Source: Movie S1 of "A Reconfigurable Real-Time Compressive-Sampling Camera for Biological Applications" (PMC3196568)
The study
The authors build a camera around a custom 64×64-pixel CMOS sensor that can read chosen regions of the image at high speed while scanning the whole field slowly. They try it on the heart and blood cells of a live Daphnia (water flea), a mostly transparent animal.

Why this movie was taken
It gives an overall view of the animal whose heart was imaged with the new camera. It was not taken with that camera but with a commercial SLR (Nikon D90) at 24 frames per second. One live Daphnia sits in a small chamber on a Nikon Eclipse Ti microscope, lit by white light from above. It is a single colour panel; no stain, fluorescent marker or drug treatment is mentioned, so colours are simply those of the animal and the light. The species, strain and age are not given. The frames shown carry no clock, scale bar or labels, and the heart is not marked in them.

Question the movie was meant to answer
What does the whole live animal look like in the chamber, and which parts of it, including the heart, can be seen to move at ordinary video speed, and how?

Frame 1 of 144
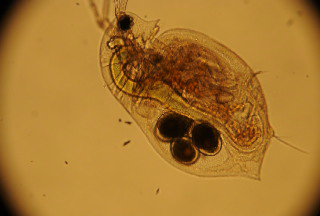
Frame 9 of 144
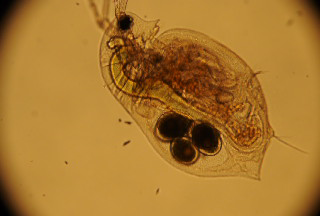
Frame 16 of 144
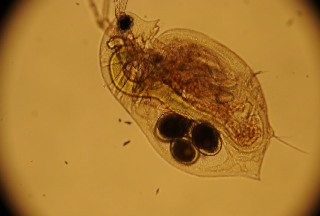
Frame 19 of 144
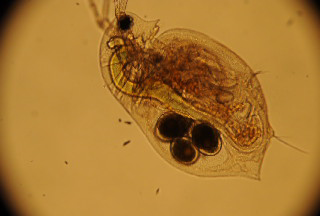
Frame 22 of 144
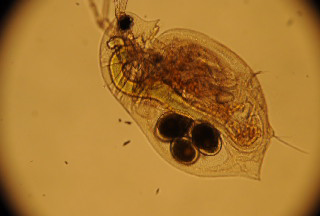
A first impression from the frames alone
The heart rate probably drifts by about one percent within six seconds, read from its slip against the camera. The moments when the heart's wide and narrow views become alike fall near 0.8, 1.9, 2.9, 3.8, 4.7 and 5.5 s, so the gaps shorten from about 1.1 s to about 0.8 s. If each gap is half a slip cycle, the beat moves from about 0.46 to about 0.6 per second away from twelve. It is therefore either speeding up above 12 or slowing below it. The contracted view also swaps between odd and even frames at each match: frames 9, 53 and 61 are narrow, 34 and 82 narrow, 56 and 100 wide, 118 narrow, 125 and 144 wide. A true weakening and recovery at fixed phase would not give that swap. The camera thus acts as a vernier on the beat. Lamp warming would favour speeding up, but the direction is a guess.

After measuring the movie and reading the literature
Water flea heart rate drifts within six seconds
In one filmed water flea, the heart's wide and narrow views slip steadily faster against the camera, which shows that its beat rate changed smoothly by about two percent in six seconds, though whether it sped up or slowed down cannot be told.

Two things could not be settled: whether this heart sped up or slowed down, and why. My tests of direction, by beat shape and by edge order, gave no verdict.

What is seen is clear, in 1 animal in 1 movie. The Daphnia heart looks wide in one frame and narrow in the next because its beat is close to half the frame rate, and it slips slowly against the camera. The wide and narrow views match at 0.83, 1.92, 2.92, 3.86, 4.73 and 5.55 s, and 5 of 5 gaps shorten in order, from 1.09 to 0.82 s. The drift is 0.0400 +/- 0.0006 Hz per second; 100 simulated constant-rate runs never exceeded 0.0014. The offset from 12 Hz grows from about 0.40 to 0.64 Hz, a 2% change, twice the reader's estimate. Eight of eight tests of parts of the heart agree; six of six other regions lack the signal.

The heart does not fade and recover: once the two leading components are put on one scale, their radius stays above 0.92 of its median. Adding or removing one frame was detected in 6 of 6 trials. Losing frames in pairs is harder to see, and 3 of 3 such trials slipped by, but many well-placed pairs would be needed to mimic the drift.

The method works on a known case. Movie S2 follows the beat directly, and it slows from 5.475 to 5.36 Hz in about 18 s. With every other frame discarded, the vernier recovers that fall in 3 of 3 overlapping stretches. But S2 does not repeat the finding at its speed: its four 6-s windows change by -0.08, +0.41, -0.42 and -0.87%. It shows that rates wander here, not that a 2% slide in 6 s is usual.

Slowing is slightly favoured, because S2 slows overall and the published rates I read reach about 10 Hz. The file may also hold only every other camera frame, giving 5.7-6.3 Hz and a 2% change over 12 s. Lamp warming is unsupported.

The paper gives about 5 Hz from a 0.6 s recording and no rate for this movie. Figure 12A probably shows another animal or moment, and Figures 10, 11 and 17 show no drift.

The nearest known work measured beat-interval variation in water fleas at 200 fps. What is left as new is one finely measured drift read from an under-sampled clip: real, small, of unknown cause, and biologically ordinary.

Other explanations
(1) Weakening and recovery at fixed phase: excluded by the parity swap and by the steady radius; <2%. (2) One dropped or doubled frame: 6 of 6 inserted cases collapse the radius to 0.22-0.33 and worsen the fit; not seen; <2%. (3) Pairs of dropped frames: these went against my first claim that losses would show as big jumps. Three of three inserted pairs left radius and fit almost unchanged, with drift 0.034-0.049. Many pairs, spread ever more densely, would be needed to make the whole drift; about 3%. (4) Camera clock sliding by 2%: implausible (inference), not testable because gut and limb rhythms are too irregular; about 2%. (5) Gut or body movement: gut share 0.5%; <2%. (6) File decimated from 24 fps: about 25%. True rate would be about 5.7-6.3 Hz, like the 5.4-5.5 Hz of S2 and S3, and the 2% would take 12 s. Against it, 320x216 is, from memory, a native D90 24 fps movie size. It changes rate and duration, not the reality of the drift. (7) Part of a random or slow wander and not a trend: compatible with S2's mixed windows; cannot be separated in 6 s.

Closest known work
Nearest: PMC7552287 (passages read). Water flea hearts at 200 fps for 10 s; D. magna 600 +/- 17 bpm, and 264 bpm at 15 C to 546 bpm at 35 C; beat-interval variability by Poincare plot. Same: beat intervals vary within seconds. Differs, and left as new: a smooth 2% trend in one animal read from the slip of an under-sampled 24 fps clip; the passages read show no such trend or reading. Others, passages read: PMC12173499 (Daphnia pulex, one dominant rate per 10 s clip), PMC4234998 (D. magna, 30 fps, 399 bpm at 23 C), PMC11205733 (5 s clips over hours), PMC6024234 (drug effects). PMC9265036: title and opening only.

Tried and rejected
Direction from beat shape: the cycle rebuilt from harmonics is nearly symmetric and cannot be matched to S3's sharp-rise, slow-fall profile. Direction from which edge leads: lags of about 0.06 cycle over most sectors, end sectors incoherent, no sure match of orientation to S3. S4: no heart peak. Gut as clock check: too irregular. S2 as a repeat of a 2% change in 6 s: failed, 0 of 4 windows. S2's drift is also not purely linear: adding a curve cuts unexplained variance from 0.172 to 0.146. Claim that any dropped frame would jump the phase: withdrawn for pairs. My first wording that the two components trace a near-circle: they trace a closed ellipse, and only the scaled radius is steady. Checks failed on indexing and were redone.

